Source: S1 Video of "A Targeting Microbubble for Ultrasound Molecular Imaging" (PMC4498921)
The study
The authors make gas-filled, lipid-shelled microbubbles carrying antibody fragments against mouse E-selectin, an adhesion molecule of inflamed endothelium, and test them in vitro and in living mice.

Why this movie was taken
It is the wild-type (C57BL/6J) part of an intravital test; a companion movie shows an E-selectin knock-out. The anaesthetised mouse had IL-1β (50 ng) injected intrascrotally about 2 h before the cremaster muscle was exteriorised. The shortened clip contains bright-field (CCD camera) images of tissue and vessels and greyscale fluorescence (SIT camera) images, in which the DiI dye in the bubble shell is the signal. By the caption, a vein runs from 5 to 11 o'clock and an artery from 7 to 3 o'clock. 1.5x10^7 bubbles were given as a tail-vein bolus at 14:30:15. The printed clock reads 14:20:00 in the first frame and 14:41:51 in the last; because the clip is cut, playback is not continuous real time. No scale bar; 20x or 40x objective.

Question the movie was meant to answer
After injection, where do the bubbles appear, how do they behave in each vessel, and how does this change with time?

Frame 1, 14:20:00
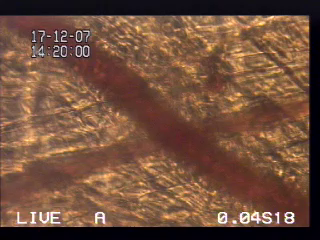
This is the cremaster, a thin sheet of striated muscle fed by arterioles and drained by venules, thin enough to watch blood flow in a living mouse. The artery (7 to 3 o'clock) delivers blood quickly under higher pressure and shear, while the wider vein (5 to 11 o'clock) collects it at lower shear. The vein appears to cross over the artery without joining it, so the two should be linked only through the circulation. Haemoglobin in packed red cells gives both lumens their contrast, and the vein's darker, denser column fits a thicker, less oxygenated one.

In other work, IL-1β drives endothelial cells to transcribe E-selectin within hours, mainly in venules, where it captures and slows leukocytes. The antibody-bearing bubbles will test whether that inflamed lining can also hold a flowing particle, with the artery as an internal comparison in the same field.

Now, about ten minutes before injection, both vessels are filled with blood and their outlines are unbroken among the muscle fibres, with no obvious haemorrhage. The streaky texture suggests flow, but one still cannot prove it. Endothelial activation is inferred from the IL-1β treatment; bright-field shows neither E-selectin nor DiI, and I cannot resolve adherent leukocytes here.

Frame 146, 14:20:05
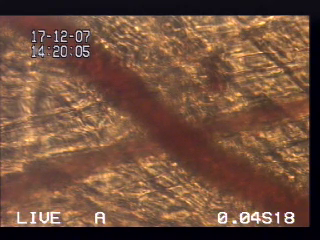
Blood is probably moving through the vein: over these five seconds the mottled red-cell column is rearranged from one moment to the next, while the adjacent muscle fibres keep their pattern. This strengthens the earlier, tentative case for flow, since a stagnant or clotted column should hold its texture. Red cells travel too far between these views for me to follow any one of them, so neither direction nor speed can be read. The artery's fainter, smoother column gives weaker evidence, as expected if its cells blur at higher speed, though the overlying tissue could also hide detail.

Neither vessel visibly narrows or widens, so no obvious vasomotion or spasm from the surgery occurs in this short window, and no blood escapes into the muscle. That matters for the test: a perfused vein can deliver bubbles to its lining and also wash away those that fail to bind. E-selectin itself remains unseen.

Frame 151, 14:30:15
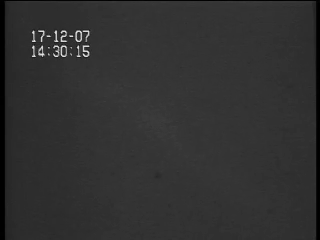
No microbubbles are detectable in either vessel at the moment of injection, so this serves as the fluorescence baseline. The signal now comes from DiI in the bubble shells rather than from haemoglobin, and the field is almost uniformly dark, with no bright particles in the lumens or on the walls. This is expected: from the tail vein, the bolus must pass through the right heart, lungs and left heart before arteries carry it to the cremaster, which in a mouse probably takes several seconds. Bubbles should therefore enter this field by the artery and reach the vein after crossing capillary beds.

A very faint, diffuse glow lies roughly along the vein's central stretch. It is probably tissue or blood autofluorescence, or uneven camera background; without discrete particles it is not evidence of bubbles.

The ten minutes since the last bright-field view are cut, and red cells are invisible here, so continued flow is assumed. E-selectin remains untested until bubbles arrive.

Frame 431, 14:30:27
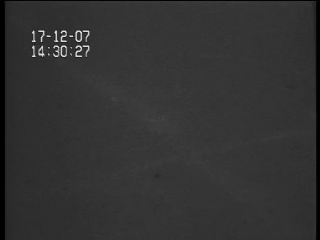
The first microbubbles have crossed the heart and lungs and reach the cremaster through its artery, as predicted, then appear in the vein about three seconds later. The artery stays dark until 14:30:22, some 7 s after injection, when a DiI streak advances from the 7 o'clock side, past the crossing, to the 3 o'clock end in about half a second. A brighter group follows the same way at 14:30:24-25. Arterial blood therefore flows from 7 to 3 o'clock here. Bubbles probably smear into streaks because they travel far while the camera gathers light. Blurred, slower signals toward 7 o'clock leave the artery's line, so they are probably in smaller vessels. By 14:30:27 only faint arterial traces pass and nothing stays where the streaks were, which argues for passage rather than capture.

In the vein a streak runs from the 5 o'clock side past the crossing toward 11 o'clock at 14:30:25, so bubbles have already found a route through capillaries or other connections, and the vein drains toward 11 o'clock. A faint compact spot then brightens toward 11 o'clock by 14:30:27. It scarcely moves over about half a second, but so brief a view cannot distinguish slow flow, rolling or E-selectin binding.

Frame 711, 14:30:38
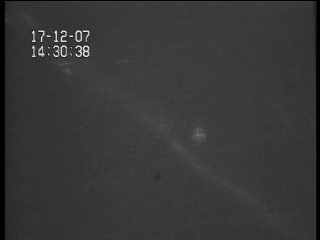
The vein is now receiving bubbles at very different speeds, and one stops, while the artery carries the bolus through without visible retention. Arterial DiI streaks keep coming, all toward 3 o'clock, including one at 14:30:35 and another at 14:30:37.

In the vein, long streaks are fast, free-flowing bubbles, but others halt and creep along the same course toward 11 o'clock. One enters view near the 5 o'clock side at 14:30:32, pauses for about a second, steps on, holds near the crossing for more than a second, then slips away at 14:30:37. A second behaves alike toward 11 o'clock at 14:30:36-38. Such stop-and-go travel, far slower than the streaks, is what rolling on E-selectin would produce, with bonds forming and breaking under shear; drift close to the wall explains the pauses less well. The spot seen at 14:30:27 has left its place. Short streaks across the vein's 11 o'clock end probably trace a small neighbouring vessel.

A blurred bubble arrives near the crossing at 14:30:36, moves a short distance toward 11 o'clock and stops within about a third of a second, then stays put to 14:30:38: the first candidate for arrest. It could be bound at the vein's edge or lodged in a small vessel; two seconds cannot establish specific adhesion.

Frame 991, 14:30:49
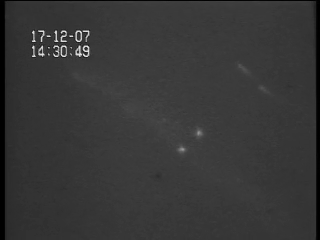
Microbubbles are beginning to stay in the vein region while the blood keeps moving. The arrest candidate noted earlier has held its place for about 13 s, far longer than the passing streaks. A second bubble is apparently caught in view: a blurred signal comes along the vein from the 5 o'clock side and, at 14:30:45, a compact DiI spot stays behind where it slowed, unmoved to 14:30:49. At 14:30:46-47 bright streaks sweep up from 5 o'clock, past this bubble and on toward 11 o'clock, so it is holding against flowing blood. Firm binding to E-selectin on the venular wall is the likely explanation, but non-specific sticking remains possible.

Not every contact holds. A small bubble creeps toward 11 o'clock at 14:30:42 and is gone a second later, and another crosses from the centre toward 11 o'clock between 14:30:45 and 14:30:47, faster than the creepers but much slower than the streaks. The artery keeps delivering, with streaks toward 3 o'clock up to about 14:30:44, and holds none. The first held bubble lies near the vessels' crossing, so I cannot firmly assign it to the vein. Paired short streaks toward 1–2 o'clock run off the artery's line, probably in a small neighbouring vessel, showing that bubbles still circulate.

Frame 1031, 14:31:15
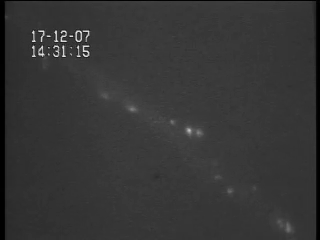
Bubbles are now accumulating along the vein. By 14:31:15 about twelve compact DiI spots lie along its course, where there were two at 14:30:50. Their compactness implies slow or stopped bubbles, as expected if inflamed venular endothelium captures them through E-selectin. One view after a 25 s gap cannot separate arrest from rolling, or this mechanism from non-specific sticking.

The first held bubble appears still in place after about 39 s, and neighbouring spots line up with it, strengthening its assignment to the vein's edge. The second, held through 14:30:50, has gone. It may have detached, rolled on or collapsed, so not every arrest lasts.

The artery carries bubbles past: at 14:30:50 a faint signal passes from the 7 o'clock side of the crossing to near 3 o'clock, the same direction as the earlier streaks. A slower pair travels together from 1–2 toward 12 o'clock, supporting a separate vessel. No spot remains on the artery away from the crossing.

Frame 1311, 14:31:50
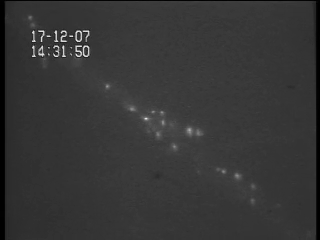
The inflamed vein has been capturing bubbles faster than it loses them: about twelve DiI spots at 14:31:15 become some twenty by 14:31:45, then settle to about seventeen at 14:31:50 as several slow bubbles on the 11 o'clock side move on. Most of the rest keep their positions from 14:31:46 to 14:31:50, so this is arrest rather than slow passage. Three, including a close pair near the crossing, appear unmoved since 14:31:15.

Other bubbles alternate between flow and arrest. From 14:31:15 to 14:31:20 one advances from the 5 o'clock end toward 11 o'clock in quick jumps of similar length, pausing for about a second between them. At 14:31:16 two spots that had sat still vanish together into a streak, and within half a second two spots stand farther downstream, near the crossing, where they stay: probably the same bubbles torn loose and recaptured. Fast streaks pass them all through the vein at 14:31:20 and 14:31:46. This fits rolling, with E-selectin bonds probably forming and breaking under shear. Arrest remains reversible: a bubble held near the 5 o'clock end through 14:31:20 is gone by 14:31:46.

Many held bubbles fall into two rough rows, perhaps the vein's two margins. A streak still passes along the artery at 14:31:20 but none is retained away from the crossing, so capture is venous; only the knock-out can show that it requires E-selectin.

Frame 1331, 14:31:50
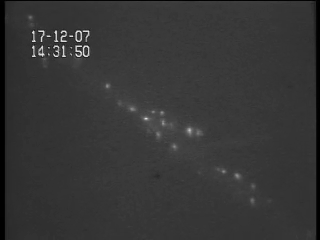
The vein's captured bubbles stay anchored within this single second: nearly all the bright DiI spots, including the pair near the crossing, keep their positions, with no clear new arrest or detachment. Holding still against flow fits several adhesive bonds per bubble, probably antibody to E-selectin.

Two fainter bubbles are still moving, both slowly toward 11 o'clock. One appears to creep away from beside a held bubble on the 11 o'clock side of the crossing, then pauses a short distance on. Another, near the 5 o'clock end, stays almost still, then makes one short step. Such stop-and-go movement fits rolling, with bonds forming at the front and breaking behind, and both bubbles support the drainage direction inferred earlier. Each shows only one step, so slow drift close to the wall remains possible.

The artery still holds no compact spot away from the crossing; at most an extremely faint streak toward 3 o'clock hints at a passing bubble.

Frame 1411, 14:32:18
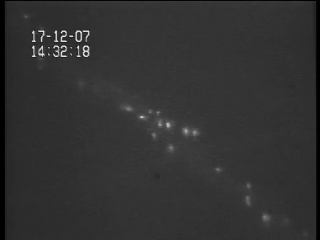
Capture and loss in the vein now look closer to balance, around a stable set of firmly held bubbles. Roughly a dozen DiI spots, including the close pair near the crossing held since 14:31:15, keep their mutual arrangement (a small shared shift is tissue drift), so these bonds have resisted venous shear for nearly 30 s or more. Two or three bubbles on the 11 o'clock side of the crossing and toward 5 o'clock have left their places. Detachment, rolling or shell collapse could explain this, but 25 s are cut. One formerly faint spot in the central cluster is now bright, perhaps a new arrival or a change in focus.

A bubble entering at the 5 o'clock end is another clear candidate for rolling: from 14:32:15 to 14:32:18 it creeps, jumps, nearly pauses and steps again toward 11 o'clock, on average some thirty times slower than the fast streaks seen earlier. Intermittent E-selectin bonding would predict this. A dimming spot farther downstream creeps the same way. Faint haze along the vein may be free-flowing bubbles. The artery still retains none away from the crossing.

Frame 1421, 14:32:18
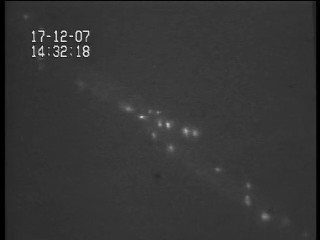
The venous endothelium holds its captured bubbles without visible change over this fraction of a second. The compact DiI spots, including the close pair near the crossing, keep their places, and I see no new arrest or detachment. This agrees with the stable bound set described earlier, but so short a window adds little to the estimate of how long the bonds last.

The only likely mover is the bright bubble near the 5 o'clock end, which seems to edge toward 11 o'clock by less than its own width while its neighbours scarcely shift. If real, this is the slow phase of a roll, when bonds to E-selectin probably hold the bubble back between jumps, but the step is close to the limit of what can be read. The faint haze along the vein changes its pattern from moment to moment, perhaps from free bubbles streaming past, though camera noise could contribute. The artery still retains none away from the crossing.

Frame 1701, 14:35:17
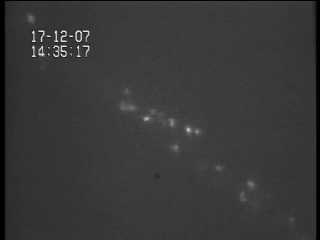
Microbubble behaviour in the vein shifts from a mix of rolling and arrest to mainly firm arrest. At 14:32:19 the bubble rolling near the 5 o'clock end breaks free, passes a held bubble in a jump of about a third of a second, and then creeps on toward 11 o'clock. At 14:32:46-50 more bubbles travel in the same halting way. A bright one beyond the cluster creeps, then takes several uneven steps toward 11 o'clock, with a fainter neighbour following. Near the 5 o'clock end another stays almost still for about two seconds, moves up to a held bubble, passes it and settles again downstream. This is strong evidence for slow travel along the wall, as successive antibody–E-selectin bonds would produce.

By 14:35:15–17 I see no rollers or streaks, although two seconds is a short sample. Clearance of free bubbles from the blood would probably explain this. About fifteen DiI spots remain, including the pair near the crossing, which has apparently held for four minutes. Some cluster members have been lost and a few spots gained toward 11 o'clock, so retention is durable but incomplete. The blurrier spots could reflect focus or shell change. The artery still retains none away from the crossing.

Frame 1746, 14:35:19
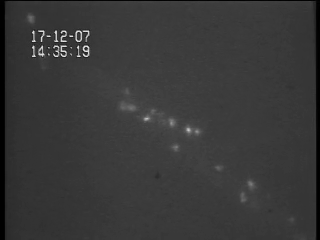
The vein's captured bubbles remain firmly arrested: every compact DiI spot, including the pair near the crossing, keeps its place and roughly its brightness, with no clear arrival, roll, detachment or sudden loss. This extends the quiet sample to about four seconds. At 14:32 similar spans caught bubbles creeping and jumping, so the supply of free and rolling bubbles has probably fallen, leaving those with enough antibody–E-selectin bonds to resist shear.

Flow itself cannot be seen here, because red cells are invisible in fluorescence and no bubble streaks through. Stalled blood could also leave bubbles motionless, but the scarcity of free bubbles, cleared by the lungs, liver and spleen or lost as their gas dissolves, seems likelier; a return to bright-field would test this. The very faint haze along the vein only flickers, so it is not evidence of passing bubbles. The artery still holds none away from the crossing.

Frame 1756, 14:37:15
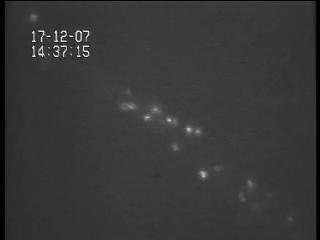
The inflamed vein is still gaining microbubbles about seven minutes after injection, while keeping nearly all those it already held. A bright, double-lobed DiI spot, perhaps two bubbles together, has appeared between the crossing and the 5 o'clock end, in line with the row that may mark one venous margin. In the central cluster a faint spot has brightened, and its neighbour now looks like a sharp spot beside a dimmer one. These could be further captures, small displacements or a focus change.

The new spot probably arrived in flowing blood, so free bubbles were not exhausted by 14:35:19, and lasting stasis becomes less likely. With nearly two minutes cut, I cannot tell whether it is bound or still rolling.

The pair near the crossing has apparently held for six minutes, as expected of multiple antibody–E-selectin bonds. A few older spots are dimmer but in place, perhaps from bleaching, focus or shell change rather than detachment. The artery still retains none away from the crossing.

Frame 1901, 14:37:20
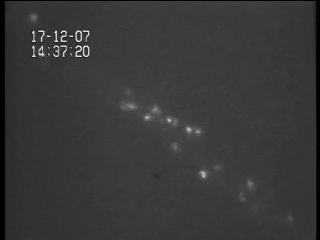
The venous endothelium holds its whole set of microbubbles in place for these five seconds, including the late arrival. The double-lobed DiI spot between the crossing and the 5 o'clock end stays put, with both lobes together. This largely settles whether it was bound or rolling, because the 14:32 rollers visibly crept or jumped within about three seconds. A long pause between steps remains possible. Inflamed venules therefore probably still offered free E-selectin minutes after the bolus, though non-specific sticking would look the same here.

The altered spots in the central cluster are equally still, so whatever changed them happened during the cut. The pair near the crossing also holds. The fainter, blurred spots flicker without moving, which suggests bubbles slightly out of focus or with altered shells rather than bubbles coming loose.

No streak or roller passes, so few free bubbles probably remain in the blood, but venous flow is again unproven. The artery still retains none away from the crossing.

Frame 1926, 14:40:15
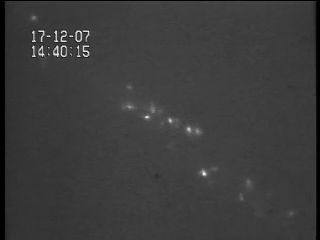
Ten minutes after injection, the inflamed venous endothelium still holds most of the microbubbles seen three minutes earlier. The pair near the crossing has apparently held for nine minutes, and the double-lobed late arrival for at least three. Such endurance fits many antibody–E-selectin bonds per bubble, since bonds that break singly can re-form while the others hold.

The clearest loss is a blurred DiI spot between the crossing and the late arrival, set apart from the main row, where only a trace of haze remains. The bubble may have detached, or its shell may have collapsed or lost dye. A focus change could also hide it, as several other spots have become sharper. The cut conceals the event, and I see no definite new capture.

Within this second, nothing rolls or streaks. Faint spots emerge only as the camera background darkens, so they are not fresh arrivals. Continuing venous flow remains unproven, and the artery still retains none away from the crossing.

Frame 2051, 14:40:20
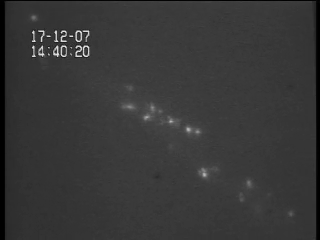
The venous endothelium keeps its microbubbles anchored for another five seconds: I see no arrival, roll, streak or detachment, and even the set's fainter members hold their places. What changes is the look of the DiI spots, abruptly at 14:40:20. The late arrival and two cluster spots break into small lobes, while the second of the pair near the crossing and blurred spots toward 5 o'clock sharpen. Simultaneous change without displacement points to a refocus or a twitch of the muscle, rather than shells collapsing. If so, these bubbles sit at different depths, as expected if they line a curved venous wall.

This weakens my earlier reading of the late arrival's two lobes as two bubbles, since focus alone may reshape a spot. The bubble I called lost at 14:40:15 now shows as a slightly more compact faint spot, so it may have dimmed or defocused rather than detached. The artery still retains none away from the crossing.

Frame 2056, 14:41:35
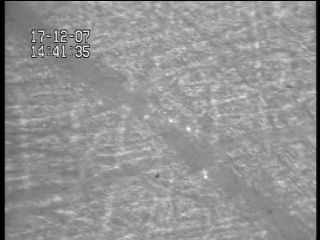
The vein's captured bubbles can now be placed on its anatomy, because transmitted light reveals the vessels while the brightest bubbles still show. Four compact bright signals coincide with spots held at 14:40:20; they may be DiI shining through, or light refracted by gas still inside the shells. One bubble of the pair near the crossing and a cluster neighbour lie on or just outside the vein's margin facing 1–2 o'clock, and the late arrival lies at the opposite margin. This supports the idea that the two rows line the venous walls, where IL-1β-induced E-selectin would be available. That bubble of the pair has apparently held for over ten minutes. The missing fainter bubbles are probably hidden by the brighter background, not detached.

Before the switch, within 14:40:20, the late arrival had become one compact spot and the supposedly lost bubble had faded again without anything moving, favouring focus shifts.

The venous lumen remains continuous and blood-filled. Its smooth column would suit moving red cells, but one view cannot show flow. The fainter artery carries no bright bubble away from the crossing.

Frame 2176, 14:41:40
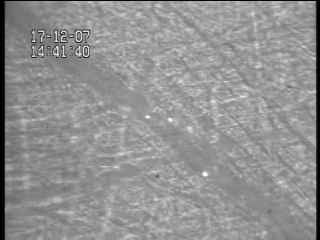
The vein's held bubbles stay at their posts on the endothelium, at different depths around its wall. Over these five seconds the sharp plane shifts repeatedly through the muscle: one set of fibres, running roughly parallel to the vein, sharpens, blurs and sharpens again, and a second set running across it is sharp for a moment at 14:41:39. The late arrival changes with it, lobed, then compact, lost, lobed, compact, lost again and compact once more, while hardly moving sideways. The bubble just outside the margin facing 1–2 o'clock disappears and returns with it when the plane moves right away from the vein, but at finer focus the two partly alternate: it is bright when the late arrival is lobed and usually dimmer when that is most compact. Such reversible changes reflect depth, not detachment, shell collapse or two bubbles merging. Refocusing or tissue movement could cause them. If part of the brightness is refraction, some bubbles still contain gas eleven minutes after injection.

The venous lumen is continuous and shows no sign of bleeding, but flow cannot be read through the focus changes. The artery still retains no bright bubble away from the crossing.

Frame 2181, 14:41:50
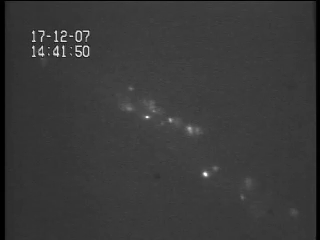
The venous endothelium still holds most of its microbubbles about eleven and a half minutes after injection. With the transmitted light off, fainter DiI spots return along the vein and in the cluster, so the bubbles missing in bright-field were mostly hidden, not detached. One is not back: the spot at the vein's extreme 11 o'clock end, which had apparently sat there since 14:31:45 and was still distinct at 14:40:20, has vanished into the background. After more than eight minutes it has probably detached or lost its shell, though defocus could hide it. The four bright-field signals match DiI spots here, so each is a dye-bearing shell. That match cannot separate DiI from refraction, so whether gas remains is still open.

Set against the vein's outline ten seconds earlier, about fourteen signals follow its course, many near one margin or the other, as expected of binding to the wall. The pair near the crossing has apparently held for over ten minutes. The artery away from the crossing retains none.

Overall, bubbles rushed through the artery, but in the vein some slowed, some probably rolled, and many stayed. Antibody–E-selectin bonding is the likely cause; the knock-out must test it.

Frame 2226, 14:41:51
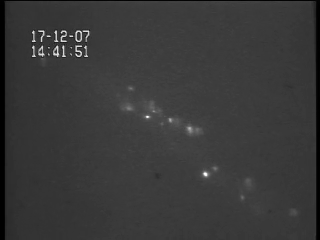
The venous endothelium keeps its whole visible set of microbubbles in place through this last second. Every DiI spot, from the faint one at the vein's 11 o'clock end to the blurred one toward 5 o'clock, holds its position, and the small changes in the dimmer cluster spots are no larger than camera flicker. Nothing arrives, rolls, streaks or detaches, so the system is still in the quiet, firmly arrested state seen since about 14:35. The artery away from the crossing remains empty of held bubbles.

One second adds little about how long the bonds last. That rests on the spots that reappear at the same places across the cuts. Nor does stillness now show resistance to shear, because the last direct signs of venous flow were the streaks and rollers before 14:33, and the late arrival suggests flow continued until some time before 14:37:15. Multiple antibody–E-selectin bonds remain the likely anchor, pending the knock-out.

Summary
IL-1β-treated venular endothelium probably displays E-selectin, which can bond with antibody on a passing bubble's shell and slow or hold it against flow. The vessels were blood-filled and the vein probably flowing at 14:20, and no bubbles were detectable at injection (14:30:15). DiI streaks crossed the artery from 7 to 3 o'clock from 14:30:22, and by 14:30:25 bubbles streaked through the vein from 5 to 11 o'clock. From 14:30:32 others moved the same way in halting steps, and the first lasting arrest began at 14:30:36. Venous spots rose from two (14:30:50) to about twelve (14:31:15) and twenty (14:31:45), then settled near seventeen (14:31:50), while some bubbles crept, jumped, or broke loose and were apparently caught again downstream. By 14:35 I saw no streaks or rollers, and about fifteen bubbles stayed put; one more joined before 14:37:15. The pair near the crossing apparently held for over ten minutes. Losses continued: the spot at the vein's extreme 11 o'clock end, held since 14:31:45, is missing at 14:41:50, though defocus could explain it.

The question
Bubbles enter through the artery within about 7 s, pass as streaks and leave none held away from the crossing. In the vein they stream, slow and accumulate, then persist as mostly stationary spots. The movie answers where, how and when clearly in outline: 14:30:22–44 shows repeated arterial transit, 14:30:32–45 halting travel and first arrests, 14:31:15–50 accumulation with release and recapture, 14:32:15–50 more probable rolling and 14:35:15–14:41:51 retention. It answers mechanism only partly. The companion knock-out supports E-selectin: there, bubbles cross the vein steadily without the stepping seen here, and I found none lastingly held in it some 5–10 min after injection; rare spots elsewhere or at its edge show that a little non-specific lodging occurs. That is one animal and another vein. Lower venous shear could still help, but the fastest venous streaks here travel about as fast as the arterial ones, and leukocyte work attributes venular adhesion to endothelial specialisation more than to flow [PMC5438556]. Cuts hide many arrivals and losses, and venous flow is unproven in the late clips.

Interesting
1. Some bubbles move in uneven steps with pauses of about a second (14:30:32–37, 14:31:15–20, 14:32:15–50), roughly thirty times slower than the fast streaks while they creep. This could mean bonds form and break as in leukocyte rolling. I am confident of the stepping, and its absence in the knock-out vein makes the cause more likely. High-speed tracking with E-selectin-blocking antibody or isotype-control bubbles, and measured wall shear, would test it.

2. A bubble joined the vein between 14:35:19 and 14:37:15, after rollers had disappeared. Capture sites may stay available while the supply of free bubbles falls. I am confident that a spot appeared, but its route is unseen and it could have rolled from upstream. Uncut imaging, blood bubble counts and a second, differently dyed dose would separate supply from site saturation.

3. Held bubbles cluster beside the crossing, many near the margin facing 1–2 o'clock. E-selectin could be patchy, or the neighbouring artery could alter local flow. Confidence is low: this is one field, and focus favours some depths. E-selectin staining, flow mapping and confocal stacks across many venules would test it.

